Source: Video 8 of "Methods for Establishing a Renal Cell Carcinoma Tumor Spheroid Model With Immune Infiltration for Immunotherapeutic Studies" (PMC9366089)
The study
The authors develop methods to grow spheroids from human clear cell renal cell carcinoma cells, add immune cells to them, and use them to test immunotherapies.

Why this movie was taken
It belongs to a live-imaging spheroid killing assay with one video per condition. A 2-day-old spheroid of 10,000 RCC7 cells (PD-L1-positive) sits in a round-bottom, cell-repellent well. Conditions were no PBMCs (blood mononuclear cells), non-activated PBMCs or IL-15-activated PBMCs from healthy donors (100,000 per well), each with no drug, nivolumab or pembrolizumab (anti-PD-1 antibodies). The file has no condition label; many small cells around the spheroid suggest PBMCs were added, but their activation and the drug are unsure. Grey is brightfield; red is propidium iodide, which marks dead cells, with background set so that spheroids without PBMCs show no red. Single panel, 4× Incucyte images, one every 2 h; the printed clock runs from 0 to 5 d 14 h. No scale bar.

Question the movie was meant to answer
Do the spheroid's shape and the propidium iodide signal change during the culture, and if so when and where?

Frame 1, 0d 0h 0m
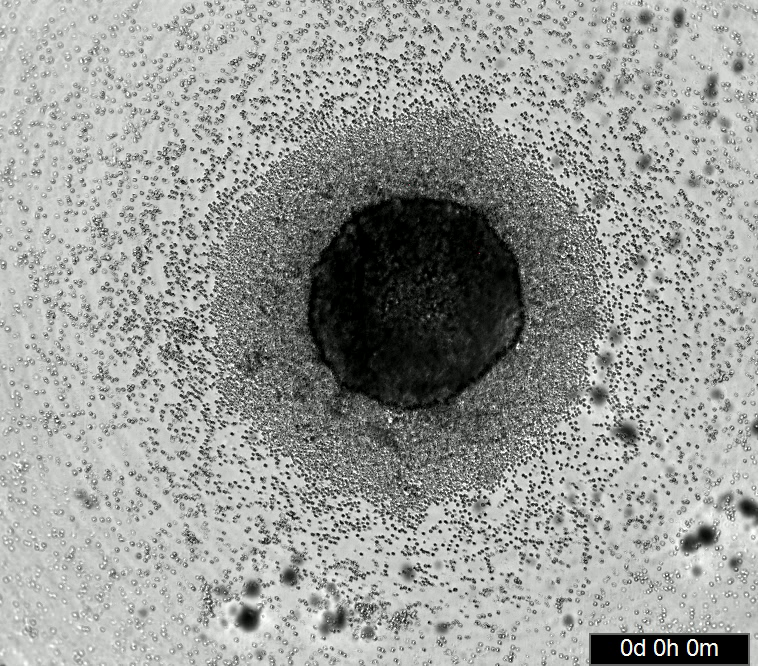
The RCC7 tumour cells have bound to one another into a compact spheroid, because the cell-repellent well gives them nothing else to hold. Its dense, multicellular body blocks most of the transmitted light, and its continuous, faintly scalloped edge indicates a cohesive outer layer. The many small round cells around it are most likely PBMCs, a mix of T cells, NK cells, B cells and monocytes. They form a crowded collar against the spheroid and thin out up the sides of the well; gravity in a round bottom explains this, so it is not yet evidence of recruitment.

In other systems, NK cells and CD8 T cells kill by forming contacts and releasing perforin and granzymes, and IL-15 strengthens this. Tumour PD-L1 can restrain PD-1-bearing lymphocytes, a brake that nivolumab or pembrolizumab blocks. The assay asks whether these cells can breach and kill the tumour, although this well's condition is unknown.

Propidium iodide enters only cells whose membranes have failed. Here it marks just one or two specks, so the culture starts with an intact spheroid and almost no detectable death, in tumour cells or PBMCs, above the threshold. Death deep in the core could be under-detected.

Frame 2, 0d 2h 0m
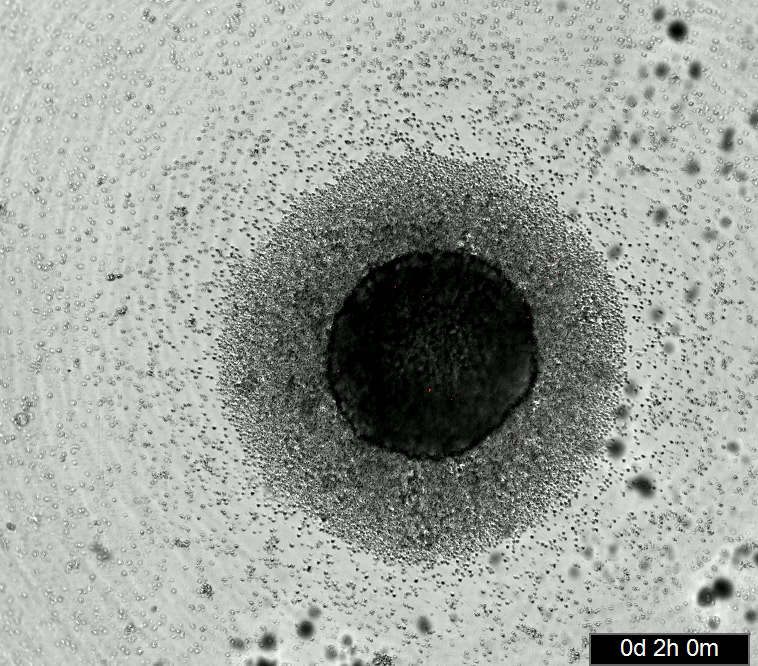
The PBMCs are still settling and packing around the tumour. The loose cells just outside the collar have thinned, while the collar has become rounder, denser and more sharply bounded at about the same width. Two hours of sliding down the repellent, curved well would explain this. Lymphocyte crawling and adhesion may contribute, but directed recruitment is not needed.

The RCC7 spheroid remains cohesive, with a continuous rim and nearly unchanged diameter, so contact with the PBMCs has not visibly loosened the tumour cells' adhesions. Its displacement is shared by the surrounding debris, so it reflects a field shift rather than migration.

Propidium iodide now marks roughly ten tiny, scattered specks, over the spheroid, at its edge and a few in the collar. A few cells have therefore probably lost membrane integrity, but these could be tumour cells or PBMCs lying on them. Early cytotoxic hits are possible; so is death from handling. With no cluster or eroding edge, sustained killing is not yet evident.

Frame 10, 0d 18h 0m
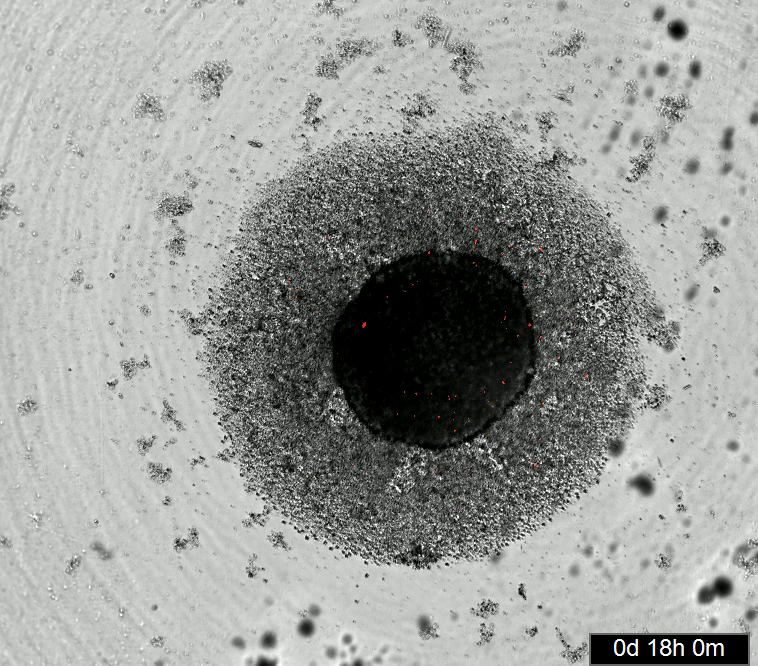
The PBMCs have shifted from mostly settling to adhering to one another. Single cells upslope gathered into small clumps by about 8 h, and these had grown into irregular clusters by 18 h while few loose cells remained. The clusters stay on the slope rather than all sliding inward, so gravity alone no longer suffices; crawling and cell-cell adhesion probably contribute. Activated lymphocytes often cluster through LFA-1 and ICAM-1, but clustering alone does not prove IL-15 treatment. The collar has also widened modestly and become coarser and ragged, probably as its cells move and clump.

The RCC7 spheroid is slightly smaller, darker and smoother-edged, which suggests continued compaction, although overlying PBMCs could add to the darkening. No breach is visible.

Propidium iodide marks more dead cells, several dozen specks over the spheroid and in the nearby collar, but their number fluctuates, dipping at 16 h. Death is thus low and scattered, and the victims could be tumour cells or PBMCs.

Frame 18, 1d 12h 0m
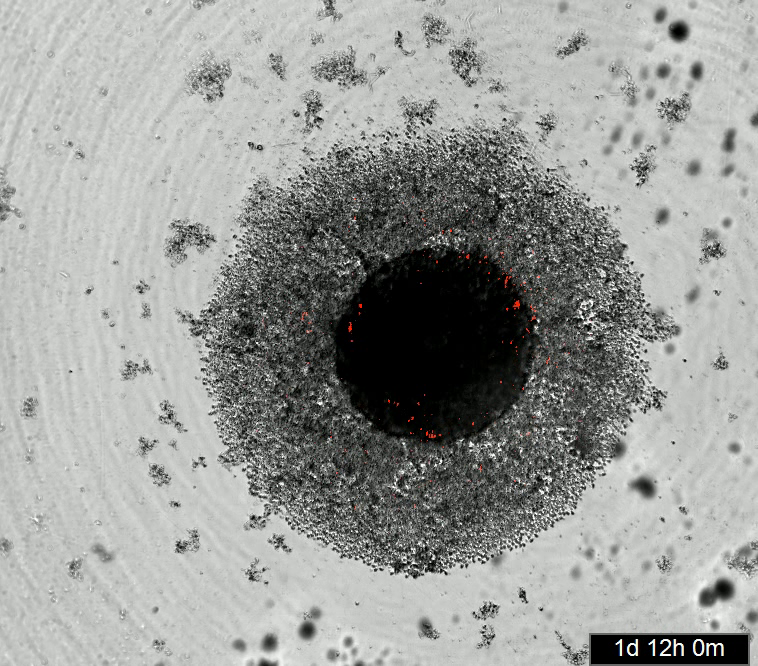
Cell death is beginning to concentrate in the outer layer of the tumour, where RCC7 cells meet PBMCs. After the dip at 16 h, propidium iodide-positive cells rise steadily, roughly fivefold by 1 d 2 h, and then change little in number to 1 d 12 h. From about 20 to 22 h most of those on the tumour lie in its margin, first along one flank. By 1 d 4 h they form patches along three stretches, including one where a single early dead spot becomes a small group. The collar holds only scattered, mostly fainter dead cells, so this is not uniform PBMC death.

That pattern fits early contact-dependent killing by NK or T cells, but dead lymphocytes stuck to the tumour could look the same. The dense core may also hide deeper death, exaggerating the rim.

The spheroid keeps nearly the same diameter, but its once crisp margin has softened in places. Surface cells may be loosening, or PBMCs may be covering them; there is no clear breach. The collar grows coarser while some upslope clusters merge, so PBMC adhesion continues without identifying the drug or activation state.

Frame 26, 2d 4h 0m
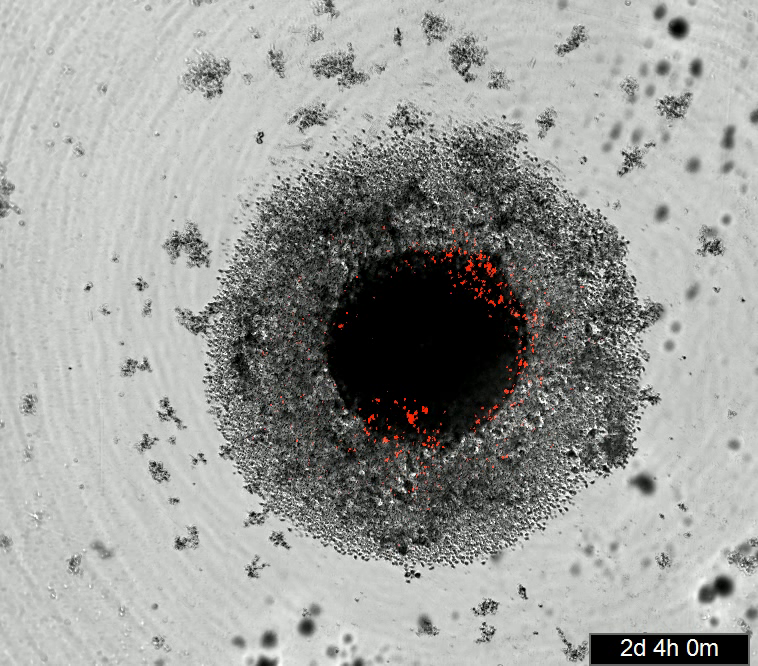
Death at the tumour-PBMC interface has become sustained and local. Propidium iodide-positive cells multiply fastest between 1 d 12 h and 1 d 18 h, about threefold in number. After that their number levels off to 2 d 4 h, while the area they mark grows more slowly, by roughly 40%. This looks like a burst of new deaths followed by enlargement of the same foci. Two of the earlier marginal foci expand into dense patches joined by a thinner arc along one flank, while the third stays sparse. Uniform culture stress or nutrient loss should affect the rim more evenly, so local contact killing by NK or T cells now looks more likely. In other systems, T cells that engage a target release chemokines that draw in more killers (PMC7669268), which could explain growth from foci.

Dead cells also become more numerous in the collar beside the lower patch, though their number fluctuates. They could be shed RCC7 cells or dying PBMCs.

The spheroid keeps its diameter, but its margin turns ragged at the patches, suggesting that RCC7 cells there are losing cohesion. The core remains unbroken, although its opacity could hide deeper death.

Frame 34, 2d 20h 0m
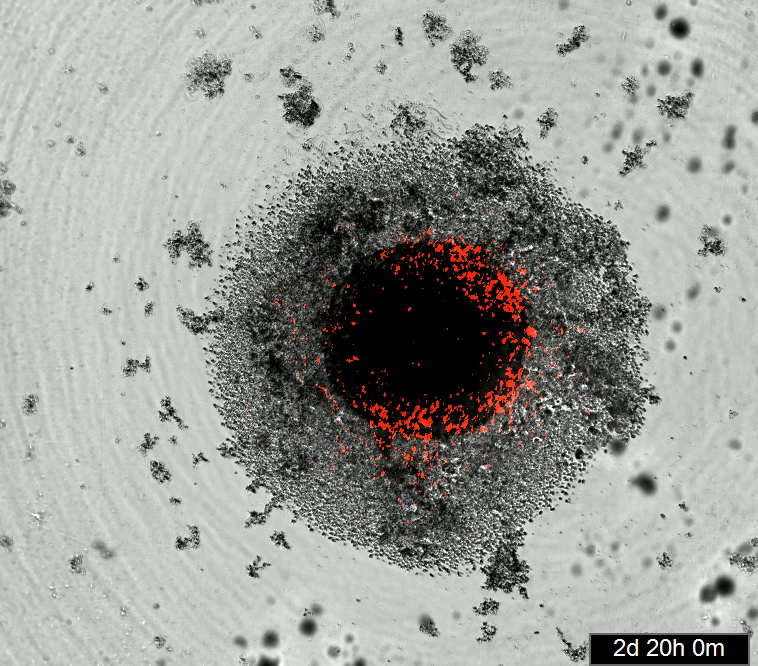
Killing is now spreading sideways through the tumour's outer layer. Propidium iodide-positive cells fill in the thin arc between the two main patches, with a dense new focus on that flank by about 2 d 14 h. By 2 d 20 h they form a broad, nearly continuous crescent, while the opposite side remains sparser. Growth from existing foci still favours contact killing by engaged NK or T cells, perhaps with local cytokine help, over uniform culture stress.

Scattered dead cells also increase across the spheroid's face. They probably lie on its near surface and do not show core penetration. The RCC7 mass keeps its diameter, so dead cells are apparently still held in place. Beside the lower patch, dead cells extend into the collar as a tongue, either shed tumour cells or dying PBMCs.

PBMCs also reorganise: a clump condenses at the collar's lower edge and moves outward, upslope, while two outlying clusters merge and compact. Gravity cannot explain that outward shift; active crawling and adhesion probably do.

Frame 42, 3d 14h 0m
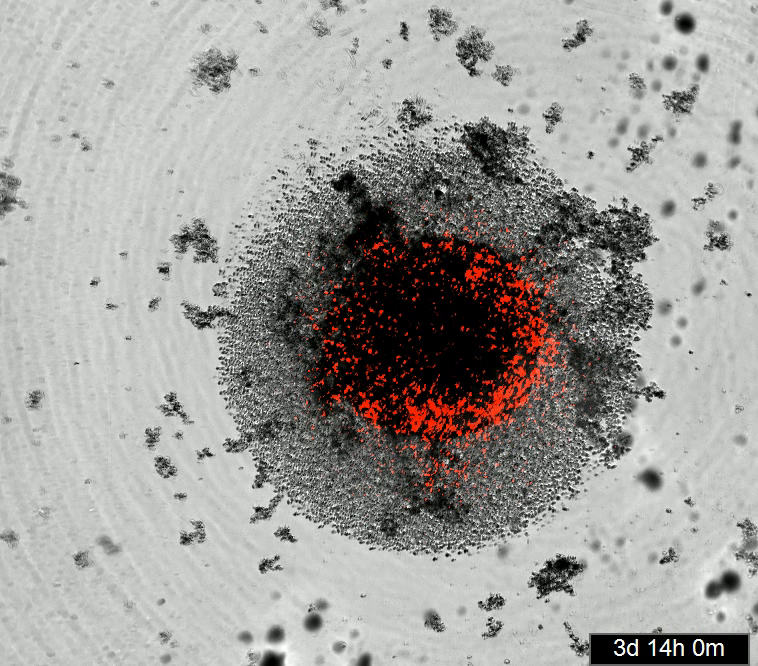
Killing has spread from one flank to most of the tumour's visible surface. Propidium iodide-positive cells mainly thicken the existing crescent until about 3d 4h. They then multiply across the face, with a clear step by 3d 6h, and by 3d 12h the formerly sparse side is populated too. The centre still has far fewer dead cells, so death probably advances inward from the PBMC contact surface, although core opacity prevents proof of infiltration. Because the threshold keeps PBMC-free spheroids unmarked, culture stress alone remains a weaker explanation.

The RCC7 mass now changes shape: it widens by about a tenth, toward the once sparse side as well as the most damaged flank, and its round rim becomes blurred and uneven. Dead cells probably lose their adhesions and spread outward, but the widening on the less damaged side means that attached PBMCs or slumping of the whole mass may also add to it.

PBMC traffic goes both ways. One clump leaves the collar completely, while an outlying cluster joins it between 3d 4h and 3d 6h, then lines up with a dense PBMC bridge touching the tumour. Dead spots do not concentrate around that bridge, so clustering alone does not predict killing.

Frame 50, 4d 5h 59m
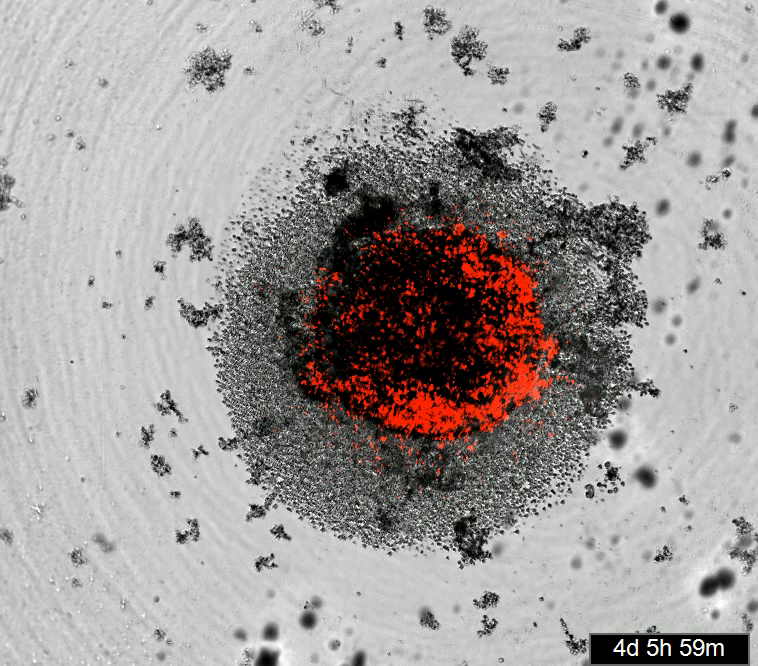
Killing now spreads across most of the RCC7 spheroid's visible face while it also deepens where it began. Throughout the interval, propidium iodide-positive cells increase proportionally faster on the face than in the rim: those over the centre roughly double by 3d 22h and double again by 4d 6h, when they cover about a quarter of it. The original crescent thickens and coalesces more slowly because it was already dense. Membrane failure is therefore still accumulating, consistent with continued NK or T cell attack. Secondary necrosis of cells hit earlier could add to it, and this projection cannot show whether killers have entered the core or only cover the tumour's near and far surfaces.

The tumour also spreads modestly toward its formerly spared side and becomes less round, probably as dying cells loosen their adhesions and the mass slumps. It remains one body, so death outpaces disassembly. The tongue of dead cells in the collar fluctuates and ends weaker, giving no sign of sustained shedding.

PBMC clusters remain mobile: between 3d 20h and 3d 22h an outlying one, probably the clump that left earlier, rejoins the collar. The PBMC bridge splits, leaving one part against the tumour.

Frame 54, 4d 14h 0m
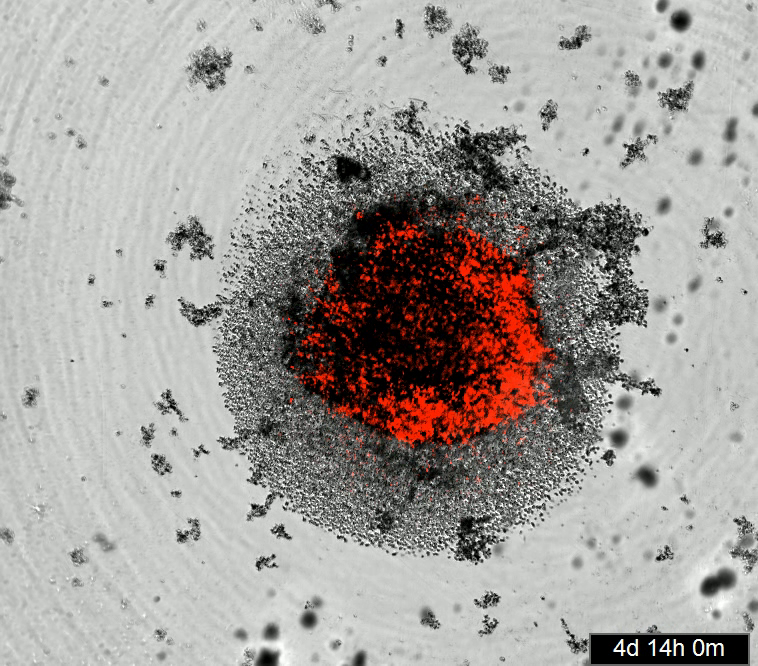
Death is now filling in inward from the tumour's rim. Propidium iodide-positive cells rise steadily through the whole interval, with no quiet phase before 4d 10h and a slightly larger step at 4d 14h. The band along the first-attacked flank becomes nearly continuous, but the largest proportional gain among the outer zones lies just inside the rim, where marked cover climbs from about two fifths to nearly three fifths. The opposite side also gains dead cells, and the centre fills more slowly with finer, sparser ones. This fits killing advancing from the PBMC contact surface, although late membrane failure in cells already undergoing apoptosis could contribute.

The RCC7 mass becomes more angular and bulges slightly at its most damaged flank, probably because dying cells no longer maintain the even cohesion that rounds a spheroid. It neither fragments nor clearly shrinks. Dead cells in the collar below stay few and fluctuate, so most corpses appear to stay attached.

PBMCs remain motile: one clump meets the dense aggregate on the tumour at about 4d 8h, then separates again by 4d 12h. The aggregate left behind flattens along the tumour edge, so adhesion there is dynamic.

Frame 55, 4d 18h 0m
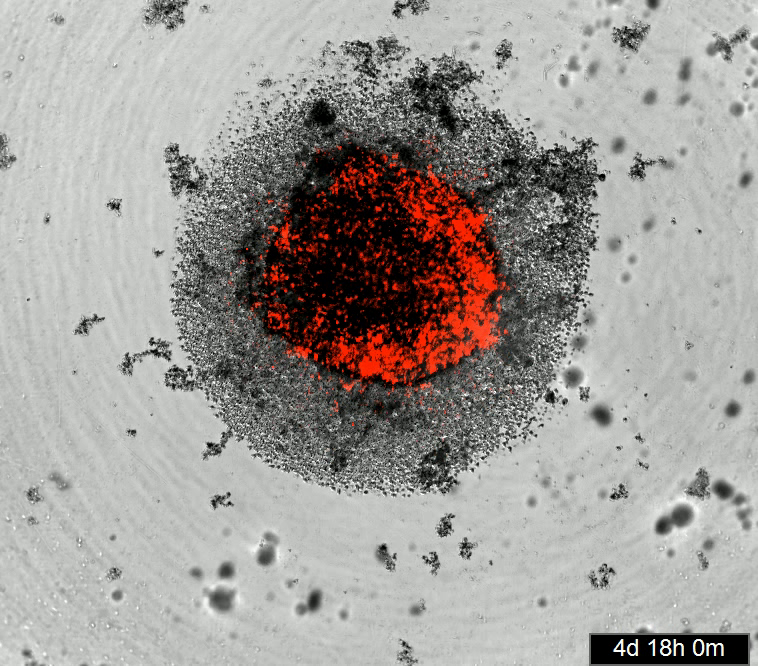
No further death can be resolved over these four hours, but the interval cannot show whether killing has slowed. The well was evidently moved between the two images: the whole field jumps, as it does in the companion wells, and returns slightly softer in focus, which could hide weak propidium iodide signal. Marked cells keep the same layout, with a thick band along the first-attacked flank and finer spots over the centre, and a total only a few per cent lower. Membrane-failed cells do not recover, so this dip is more likely optical than biological.

The RCC7 mass stays in one piece. Its most damaged flank looks slightly less angular, so the earlier bulge was not the start of fragmentation. Its displacement is shared with the debris and is a field shift.

Relative to the tumour, an outlying PBMC cluster moves inward to the collar, a neighbouring one at the collar edge is no longer distinct, and several small clusters on the same side gather or disappear. The collar's loose margin on the other side fills in. Because this happens as the plate moves, jostling and gravity could explain it without crawling. The aggregate flattened on the tumour edge becomes less compact.

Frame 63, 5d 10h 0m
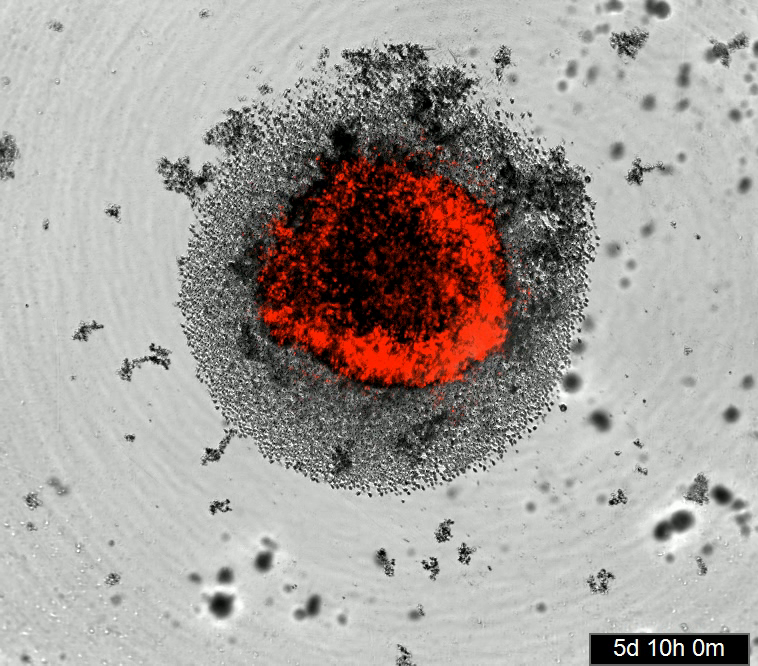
Killing continues, and it now shifts from the first-attacked flank to the rest of the tumour. By 4d 20h total propidium iodide signal already exceeds its level before the plate moved. The first-attacked flank gains at that point and then hardly changes, with 85 to 90% of its visible rim marked, so it is probably close to saturation. The less affected side then climbs steadily, its marked cover roughly doubling by 5d 10h, and the zone inside the rim fills as well. By 5d 8h to 5d 10h the band extends under the tumour to meet that side, making a thick, nearly complete ring with a weaker stretch on one shoulder. This ring still suggests death led from the PBMC contact surface, with late membrane failure of earlier-hit cells probably adding to it. Fainter, blurred signal also builds over the centre, perhaps from deeper dead cells, but out-of-focus light prevents proof of core killing.

The RCC7 mass becomes a rounded triangle yet neither fragments nor clearly shrinks, so corpses probably remain bound together.

A PBMC cluster travels from far upslope to the collar between 5d 0h and 5d 2h, then starts merging with it; such a rapid inward move is probably mostly sliding. The clump at the collar's lower edge persists to 5d 8h, then loosens and shifts inward.

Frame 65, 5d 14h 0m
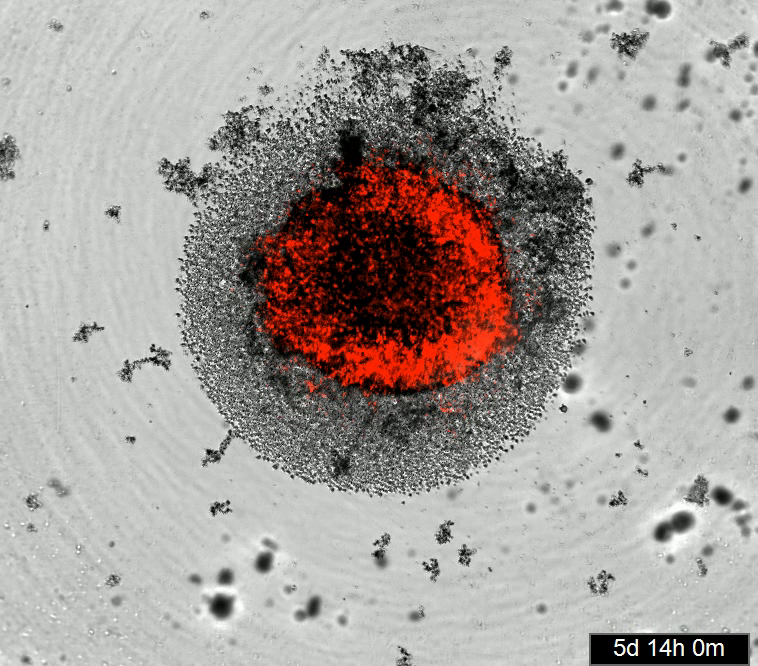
Death is now spreading more evenly around the tumour rather than jumping in total. Around 5d 12h the signal thins by a few per cent in several stretches of the ring, most clearly on the lower flank and the less affected side, but those stretches recover by 5d 14h, so this is a passing fluctuation and not a loss of dead cells. By 5d 14h propidium iodide-positive cells multiply on the less affected side, around the top and just inside the rim, while the first-attacked flank stays level near saturation, making a broader but more mottled ring. Some of the mottling may come from corpses shifting, losing stained DNA or being covered by PBMCs. The centre keeps finer, weaker signal, so core killing remains unproven.

The tumour keeps its rounded-triangular outline and its size, so the softened mass is neither rounding up nor breaking apart. Dead cells build up steadily in two patches of collar beneath the tumour, perhaps shed RCC7 cells or dying PBMCs, but the main body stays joined.

A PBMC aggregate at the tumour's upper edge condenses into a dense column, so adhesion continues.

Over the movie, death began at the margin after about a day and spread around it and across the face, with shape loss following. That supports PBMC-mediated killing but cannot reveal the drug or activation state.

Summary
RCC7 tumour cells cohere into a compact spheroid, and PBMCs settle around it as a collar, initially by gravity. By 18 h the remaining loose PBMCs have clustered, and later clumps join, leave and merge, which implies adhesion and probably crawling, although moves around 4 d 18 h coincide with the plate being shifted. The spheroid first compacts slightly, as PBMC-free ones also do. Propidium iodide-positive cells stay few to about 18 h, gather at the margin from about 20 h and form three marginal patches by 1 d 4 h. They multiply about threefold between 1 d 12 h and 1 d 18 h, form a crescent along one flank by 2 d 20 h, and cross the face from about 3 d 6 h. The first-attacked flank is nearly saturated by 4 d 20 h. The other side then catches up, making a thick, nearly complete ring by 5 d 10 h that is broader but mottled at 5 d 14 h. The tumour widens and loses its round outline from about 3 d, yet stays in one piece. The likeliest mechanism is contact killing by NK or T cells working inward from the PBMC interface, with late membrane failure adding to the signal. The movie identifies neither the killers nor every victim.

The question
Yes, both change, and the movie answers when and where clearly at the level of the projected image. Propidium iodide is almost absent at 0 d, patchy at the margin at 1 d 12 h, a crescent with spots across the face at 3 d 14 h, a thick band at 4 d 14 h and a broad ring at 5 d 14 h. The spheroid shrinks by about 5% in diameter to 1 d 12 h and is back near its starting size at 2 d 20 h. It then widens and becomes irregular (3 d 14 h), angular (4 d 14 h) and finally a rounded triangle (5 d 10 h to 5 d 14 h), without fragmenting.

Companion movies help with the cause. Three wells with no visible PBMCs (Videos 1, 4 and 7) stay essentially unmarked for the whole culture and do not widen appreciably, so both the death and the broadening here depend on, or at least accompany, the PBMCs. Another PBMC well (Video 2) dies over a similar time course, while Video 9 is extensively marked within hours, so the present killing is comparatively slow. That would suit non-activated PBMCs, but the files are unlabelled and single, and Video 9 starts with marked patches, so no drug or IL-15 effect can be inferred. Core death is hidden by opacity, and tumour and PBMC corpses look alike.

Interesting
The dying tumour broadens, by roughly a quarter in width between 0 d and 5 d 14 h, while PBMC-free spheroids shrink or keep their size. Loosened adhesions, swelling or attached PBMCs could explain this. The widening is fairly certain, its cause is not. Labelled tumour cells, E- or N-cadherin staining and sections would separate these.

Death starts in a few foci and stays ahead on one flank for days, although PBMCs surround the tumour. Video 2 also develops a one-sided crescent, on a different side, so the asymmetry is not unique to this well. Early hits may recruit more killers, as T cells do through CCL3 and CCL4 in other tumour models (PMC7669268), or that flank may have less PD-L1 or more ligands for killers. I am confident of the asymmetry, not the reason. Replicates, labelled NK and CD8 T cells, chemokine blockade and PD-L1 maps would test it.

The densest PBMC aggregate on the tumour, present by 3 d 14 h, does not coincide with the densest death. It could be rich in monocytes, regulatory T cells or proliferating lymphocytes, or simply hide signal. Confidence is low. Immunostaining and confocal imaging of cleared spheroids would help.

